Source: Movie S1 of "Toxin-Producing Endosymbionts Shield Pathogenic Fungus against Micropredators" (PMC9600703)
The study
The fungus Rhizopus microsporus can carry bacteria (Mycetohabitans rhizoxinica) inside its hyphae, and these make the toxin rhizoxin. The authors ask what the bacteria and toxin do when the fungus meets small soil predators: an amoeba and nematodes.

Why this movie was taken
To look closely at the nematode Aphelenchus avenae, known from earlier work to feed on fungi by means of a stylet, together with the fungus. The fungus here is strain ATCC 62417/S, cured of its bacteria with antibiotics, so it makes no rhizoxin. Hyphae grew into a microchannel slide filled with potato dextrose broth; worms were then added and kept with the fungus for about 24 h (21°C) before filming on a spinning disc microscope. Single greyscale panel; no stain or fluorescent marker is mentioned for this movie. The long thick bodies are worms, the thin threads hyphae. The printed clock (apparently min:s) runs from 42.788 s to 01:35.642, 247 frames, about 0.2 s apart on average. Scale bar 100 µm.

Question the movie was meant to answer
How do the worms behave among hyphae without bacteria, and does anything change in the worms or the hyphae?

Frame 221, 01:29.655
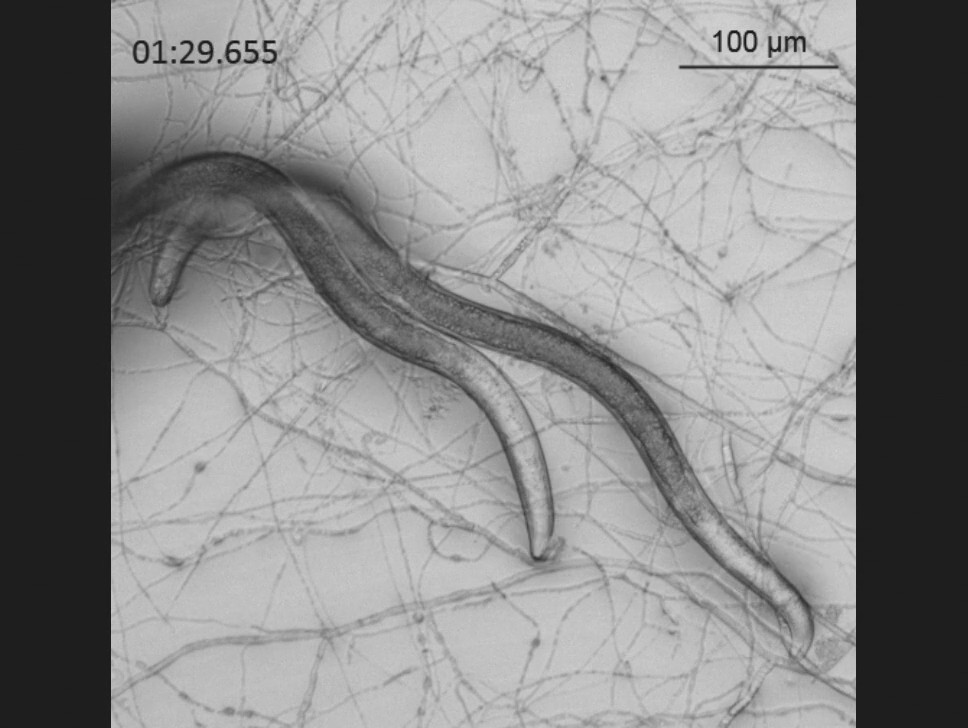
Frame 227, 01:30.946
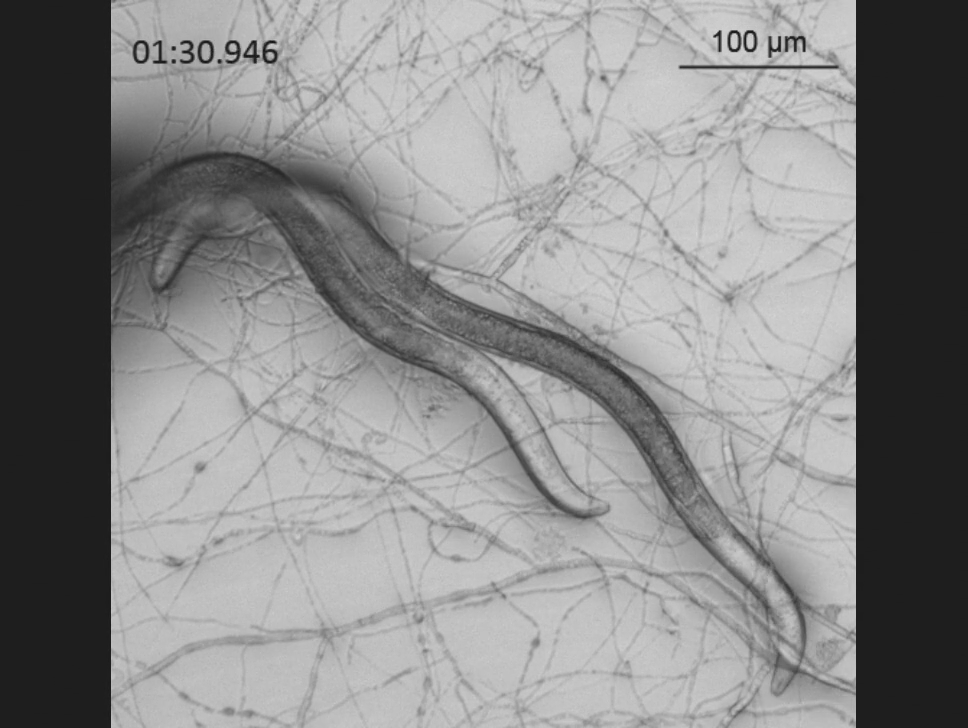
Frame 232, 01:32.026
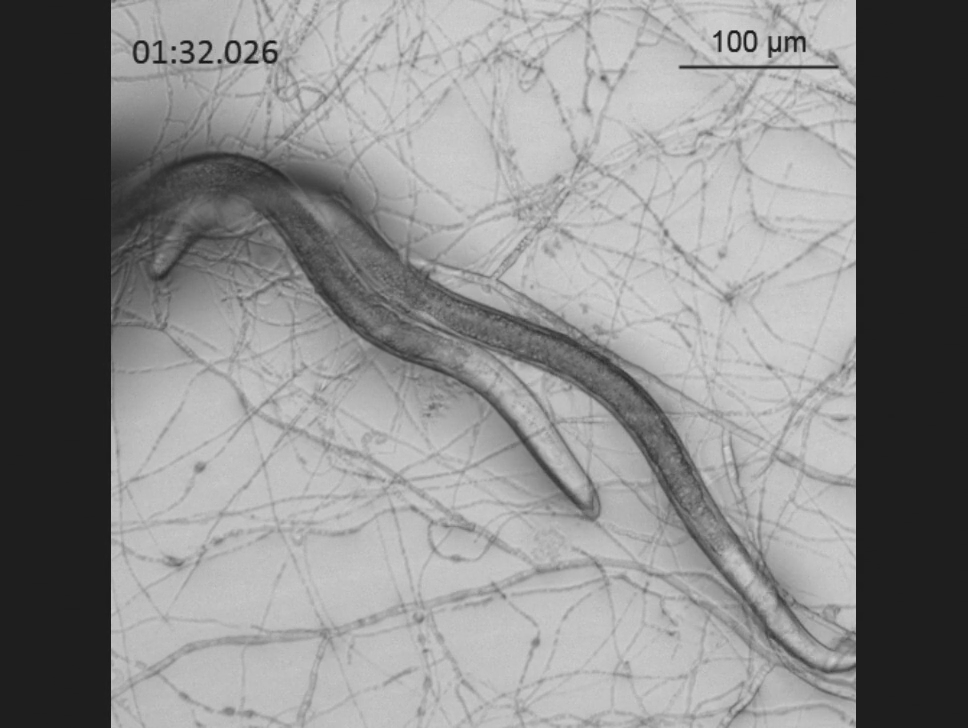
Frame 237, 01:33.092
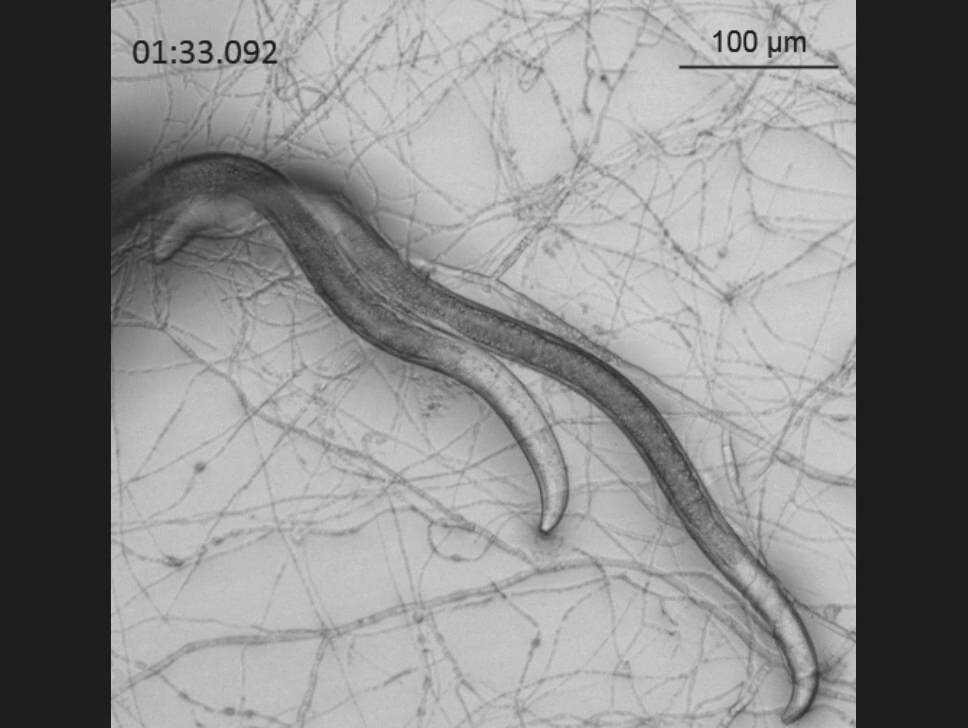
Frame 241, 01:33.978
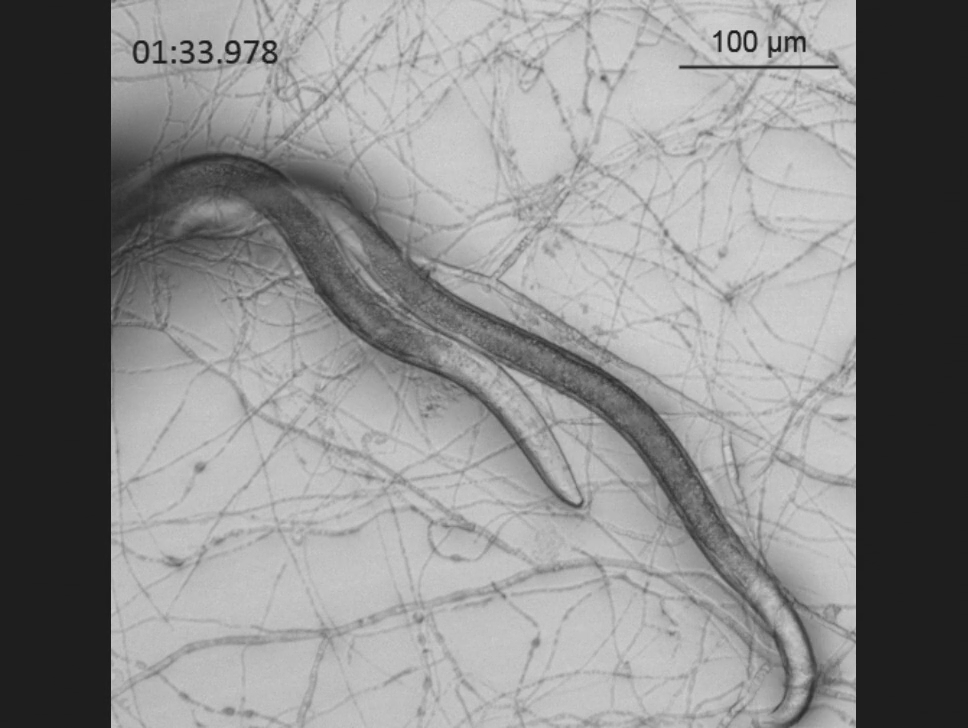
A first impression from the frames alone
Spilled cytoplasm stays together as a lobed clump while the wound stops draining within about a second. The plume at frame 221 is a curled, coherent body. By frame 225 it is a pale, lobed rosette of roughly 20 µm, and it stays in place without visible growth or dispersal to frame 247, even when the worm's head returns to its edge. Free cytoplasm in liquid broth should spread, so this looks like gelled protoplasm. Established knowledge: fungi of this group lack Woronin bodies, and rapid protoplasmic gelation at wounds has been described in Mucoromycota. Inference: the same response probably closes a natural nematode wound here. Stylet wounds may be a common setting for this defence.

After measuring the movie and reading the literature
Worm-bitten fungal thread stops leaking in a second
In the one worm bite that could be watched, the fungal thread spilled a blob about 20 µm wide for about a second, and then its contents slid past the wound to refill the other side instead of draining out, as if the hole had sealed.

What cannot be tested here comes first: this is one withdrawal in one hypha, with no marker and no second movie, so neither repeatability nor the mechanism of closure can be judged.

Two worms lie among the hyphae. The second has its lips against a thick hypha, and during feeding the contents stream from the right to its mouth at about 12-16 µm/s, slowing to roughly 10. When the head pulls back at frames 219-220, a plume bursts out, and by frame 225 it is a pale lobed clump about 20 µm across. The authors print the same clump in Fig. 6C. It stays within a pixel of its place for five seconds, with little or no growth. It is not frozen: its inner pattern changes (correlation 0.40 by frame 247, against above 0.8 in a static field) and its contrast falls by about 30%, some of which may be the worm's shadow or focus.

The telling part is the flow inside the hypha. In the burst, contents on the left near the hole run right, toward it, while features on the right run left; the movie is too slow for reliable speeds elsewhere. After frame 225 this changes. Contents on both sides slide leftward together, decaying with a time constant of about one second: 15 µm on the right of the wound, 13-15 µm just left of it, 12.5 µm farther left. Control strips and control times show no such coherent motion, apart from real feeding inflow. So almost nothing more converges on the wound; contents pass it. My first version said the opposite because its tracker locked onto fixed structures, and that claim is withdrawn. The first reader's 'stops draining within about a second' holds for this event.

Why does it stop? If the hole were still open, the left side should drain toward it rather than fill away from it. I therefore think the hole was largely blocked by frame 225 (0.75, inferred). Spent turgor with an open hole remains possible. What blocks it is untested. Gelation on wounding is reported for Mucoromycota (cited in PMC10023807; the original was not available), but jammed organelles would look the same. The clump's persistence is weak evidence for a gel, since organelles diffuse only a few micrometres in five seconds and a relative's released contents form droplets.

The source paper reports the wound and the spill, not the flow, timing or closure. My searches, limited to titles and abstracts of open papers, found no account of a nematode stylet wound sealing in such a fungus. This is a likely new setting for a known response. Repeated withdrawals filmed faster, with a cytosolic marker, would decide it.

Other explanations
(1) Turgor simply spent with the hole still open, about 0.2. For: an exponential stop also fits pressure relaxation. Against: contents flow past and away from the hole on the left. It could survive if the left part was drawn by something else, such as another leak to the left or resumed leftward streaming (about 1.3-1.9 µm/s before puncture, a check, well below about 10 µm/s here).
(2) Clump is a viscous or membrane-resealed group of vesicles, not a gel, about 0.45 for the clump. For: lobed texture, internal rearrangement, and Phycomyces contents released by incision form cytoplasmic droplets. Over 5 s micron-sized organelles would diffuse only a few µm (inference), so lack of spread is weak evidence for gel.
(3) Hole blocked by jammed organelles or wall recoil rather than gelation: not separable here.
(4) Regurgitated worm material, about 0.05: the plume starts at the hole as the head leaves and hyphal contents rush there in the burst.
(5) Image artefact, <0.03: clump absent before frame 219 and printed in Fig. 6C; flow absent in control strips. Shadow or defocus may explain some fading.

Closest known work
Nearest opened: PMC10023807, on septal pore plugging in Aspergillus, which states that 'the aseptate phylum Mucoromycota exhibits protoplasmic gelation', citing Nguyen et al. 2021 Curr Biol (not found in the open collection; not opened). Same: wound closure in this phylum. Left as new: a nematode stylet wound in Rhizopus, its roughly 1 s burst, and flow past the wound afterwards.
PMC9600703 (source, opened): same event, reported only as cytoplasm release.
PMC10301571 (opened): Phycomyces contents released by incision form droplets; supports the non-gel rival.
PMC6434838 (opened in part): A. avenae on Coprinopsis, defence genes; no wound leak in the passages returned.
PMC10964749 (opened in part): cytoplasmic retraction in arbuscular mycorrhizal fungi; no nematode wound in the passages returned.
PMC6238071 (abstract only): fungal defence proteins.

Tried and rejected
Looked first at the wrong worm; the event is at the second worm near x 548, y 545. Energy-threshold segmentation failed and was replaced, still with some bad frames. Left-side template tracking and window correlation locked onto fixed structures and gave a false 'left side static'; replaced by static-removed shear and decay-law fits with controls. With the pre-event static image subtracted instead, most windows favoured zero displacement because contents settle in new places that stay unsubtracted; only the far-left windows still showed +10 to +12 µm. Far-right window gave no usable result (coherence 0.25). Burst speeds other than left-near are unreliable. A whole-field search for other new spills was dominated by worm motion; none was counted. Older granular patches look like earlier spills but their origin is unseen.

